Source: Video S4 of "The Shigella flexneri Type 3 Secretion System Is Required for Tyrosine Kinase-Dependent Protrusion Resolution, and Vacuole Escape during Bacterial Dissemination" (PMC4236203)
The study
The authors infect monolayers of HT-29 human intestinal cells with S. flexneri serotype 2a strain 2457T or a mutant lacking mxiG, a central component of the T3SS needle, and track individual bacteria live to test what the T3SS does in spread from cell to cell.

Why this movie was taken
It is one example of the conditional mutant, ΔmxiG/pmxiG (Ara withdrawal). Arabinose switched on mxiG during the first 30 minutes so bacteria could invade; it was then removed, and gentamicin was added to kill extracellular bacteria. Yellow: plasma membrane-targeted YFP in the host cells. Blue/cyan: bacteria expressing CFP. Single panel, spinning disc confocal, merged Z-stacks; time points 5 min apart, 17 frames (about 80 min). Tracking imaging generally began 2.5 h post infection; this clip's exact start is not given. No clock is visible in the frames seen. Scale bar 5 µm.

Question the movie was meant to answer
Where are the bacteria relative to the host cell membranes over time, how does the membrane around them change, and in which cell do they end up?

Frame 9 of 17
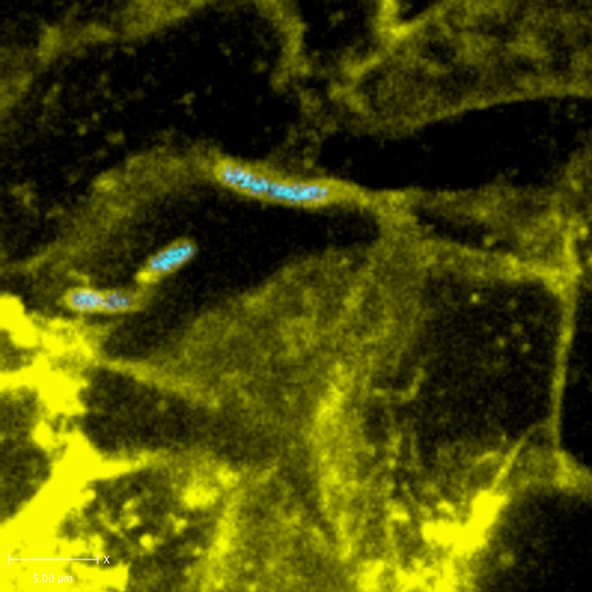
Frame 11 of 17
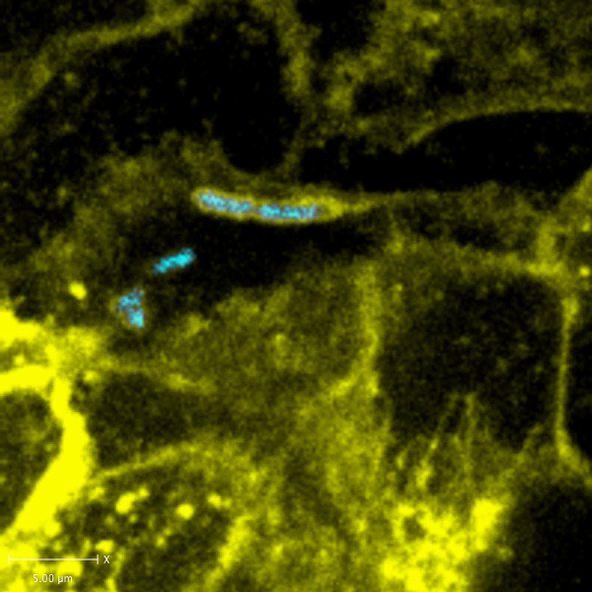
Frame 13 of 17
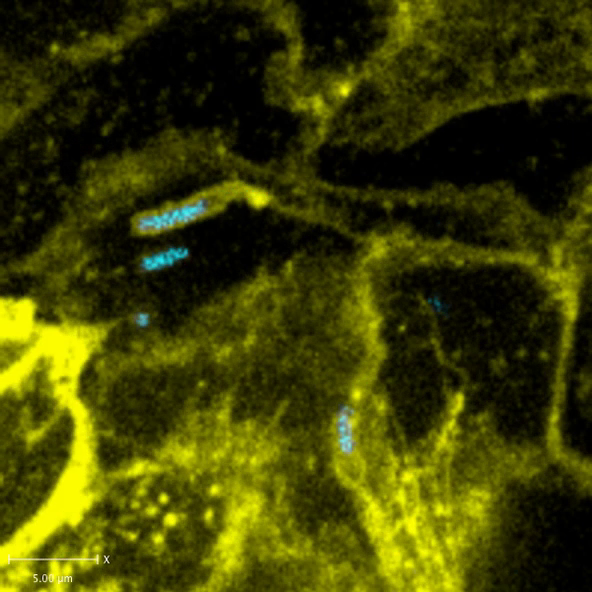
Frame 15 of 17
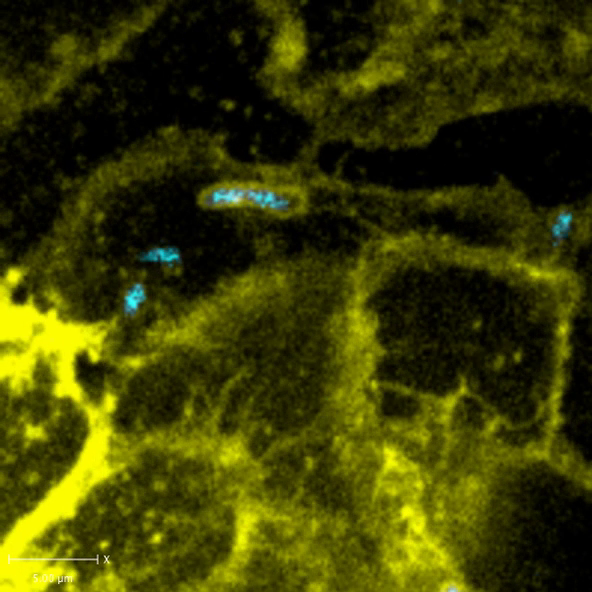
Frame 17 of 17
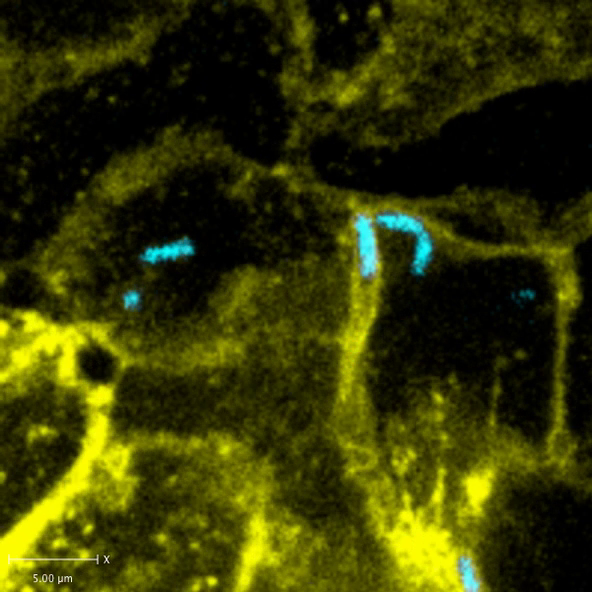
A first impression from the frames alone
The rimless, apparently escaped daughter neither moves nor visibly grows, while the enclosed bacterium elongates and divides. Seen: the inner daughter is about 2.5 µm long when its YFP rim is present (frames 8-9) and still only about 2-3 µm at frame 17, with almost no displacement. Over a similar period the upper rod, still YFP-lined and connected to the donor, grows to about 7 µm (frame 11) and splits into two rods of nearly 4 µm (frame 12). Established: Shigella normally grows and moves once free in cytosol, and rim loss is read as vacuole escape. Inference: the notes discuss the stillness but not the lack of growth. Together they allow another reading: the YFP marker may have left the vacuole membrane (sorting or membrane remodelling) without rupture, or the bacterium escaped but was damaged or captured (septin cage, autophagy). A tethered protrusion still open to donor cytosol could feed its bacterium better than a sealed compartment. Tilt and merged Z-stacks make small length changes uncertain.

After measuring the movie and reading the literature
Separated bacterium grows slowly while its membrane fades
In one movie of a Shigella mutant, one bacterium that had broken away into the neighbouring cell kept nearly still and appeared to lengthen only about 1.3-fold in 45 minutes while its membrane wrapping faded, whereas one bacterium still attached to the first cell by a tube lengthened 1.9-fold in 40 minutes and divided; why is untested.

What cannot be decided comes first: there is no rupture marker, second membrane colour, septin or autophagy marker, or 3D length here, and only one separated rod could be measured. The claim kept is therefore about one bacterium in one movie.

Two needle-deficient bacteria push into a neighbouring cell. The upper one stays in a membrane tube connected to the donor. The lower one divides, its tube breaks down, and both daughters end in the neighbour. The first reader saw that one daughter loses its rim yet neither moves nor grows, while the enclosed upper rod grows and divides.

The contrast is there in two dimensions but overstated. The upper rod lengthens from 4.3 to 8.2 µm in 40 min and is two rods at frame 12. The lower daughter is flat over frames 8-13 and reaches about 3.5 µm by frame 17, 1.27-fold in 45 min, mostly in one late jump. Half-maximum lengths agree. Normal growth hidden by tilt would need 47-60 degrees, which is unlikely but possible, since its sister tips end-on and basal planes were removed.

Its rim fades from 95 to 25 over frames 9-12, while the upper rod's stays bright. Lengthening was already slow while the rim was present, so rim loss did not start it. I lean towards a severed vacuole or remnant losing its marker, partly because a mutant vacuole in S3 scored as unescaped also dims.

Several results speak against this. Late rim values (16-28) overlap those of donor rods measured the same way (0-24, and 139 beside bright membrane), so a lasting rim is not shown. The one wild-type escape also declined before its abrupt drop (90 to 58, then 5). The authors report that trapped mutants keep dividing, and cyan area of separated bacteria in S5 rises. A sealed compartment therefore does not in general stop growth. Nor does stillness: one stationary cytosolic rod in S5 grows and divides. Septin restriction after real escape and plain variation remain open.

Fig. 5B shows this rod without comment; growth by compartment and rim-fade kinetics are not reported. The nearest later study requires regained motility as well as rim loss to score escape, which this rod does not show. Fig. 5B time labels do not fit the frames, so absolute rates are uncertain. This is a modest caution, not a finding about Shigella growth in general.

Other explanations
1) Individual variation plus z-tilt and clipping (30%). FOR: 1 rod; dim at F14-15; jump at F16; sister tips end-on; basal z-planes excluded from merged stacks. AGAINST: flat F8-13 at steady brightness; 47-60 degrees needed.
2) True escape, then restriction, e.g. septin cage (25%). FOR: cages restrict cytosolic Shigella; late rim not distinguishable from none; about 9/60 mutants do become free (60-23-28, my arithmetic). AGAINST: slow before rim loss; no marker.
3) Dead or damaged (5%). AGAINST: late lengthening; integrated CFP rises from about 97 to 137-149.
4) Stillness alone means arrest: disfavoured by 1 of 1 stationary cytosolic donor rod in S5, which gains area x1.59 F13-21 and becomes two by F23; mutants sustain motility less well.
5) Tether feeds its bacterium (part of the novel case): S5 protrusion contents double in about 26 min apparent, but S5 separated bacteria keep gaining area, and the lower lineage here was also fast in its protrusion at F3-6 (about 40 min, wide error). Untested.

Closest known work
Nearest: PMC8903249 (opened, passages): HT-29 mbYFP tracking; escape scored by YFP disappearance AND regained actin motility, which this rod does not show; mutants divide and branch in tethered vacuole-like protrusions. Not seen there: single-rod elongation after separation.
PMC4236203 (opened): same movie; vacuole failure and division in vacuoles; no growth comparison.
PMC12421969 (opened, passages): two-colour host membranes, intermediate disruption states; HeLa, IpaC mutants.
PMC4931556 and PMC13732209 (opened, passages): septins restrict cytosolic Shigella proliferation / growth; no vacuole step in the passages read.
PMC12165337 (opened, passages): tethered versus sealed compartments; no growth in the passages read.
PMC6056868 (LC3 in dissemination): reference only, not opened.
Left as new: one measured slow separated rod beside a fast tethered one.

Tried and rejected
Bleaching as cause of rim loss: rejected, upper rim stays 78-106. Threshold artefact: half-maximum agrees. A persisting faint rim at F16-17 (double-edged profile): withdrawn, donor rods overlap in value and chroma smear was not controlled. The rate-difference z of 8.6: not used; it drops F14-15, frames are not independent, and it is one rod against one. Growth in S3 vacuoles by area: flat, but the authors count at least 5 bacteria, so the measure fails there. Outer sister: tilts end-on. If the lineage link is swapped, outer doubles in about 30 min F5-9, otherwise about 87 min. S1 after escape: 3 frames, too short. Ring ratio: unstable near the bright neighbour.

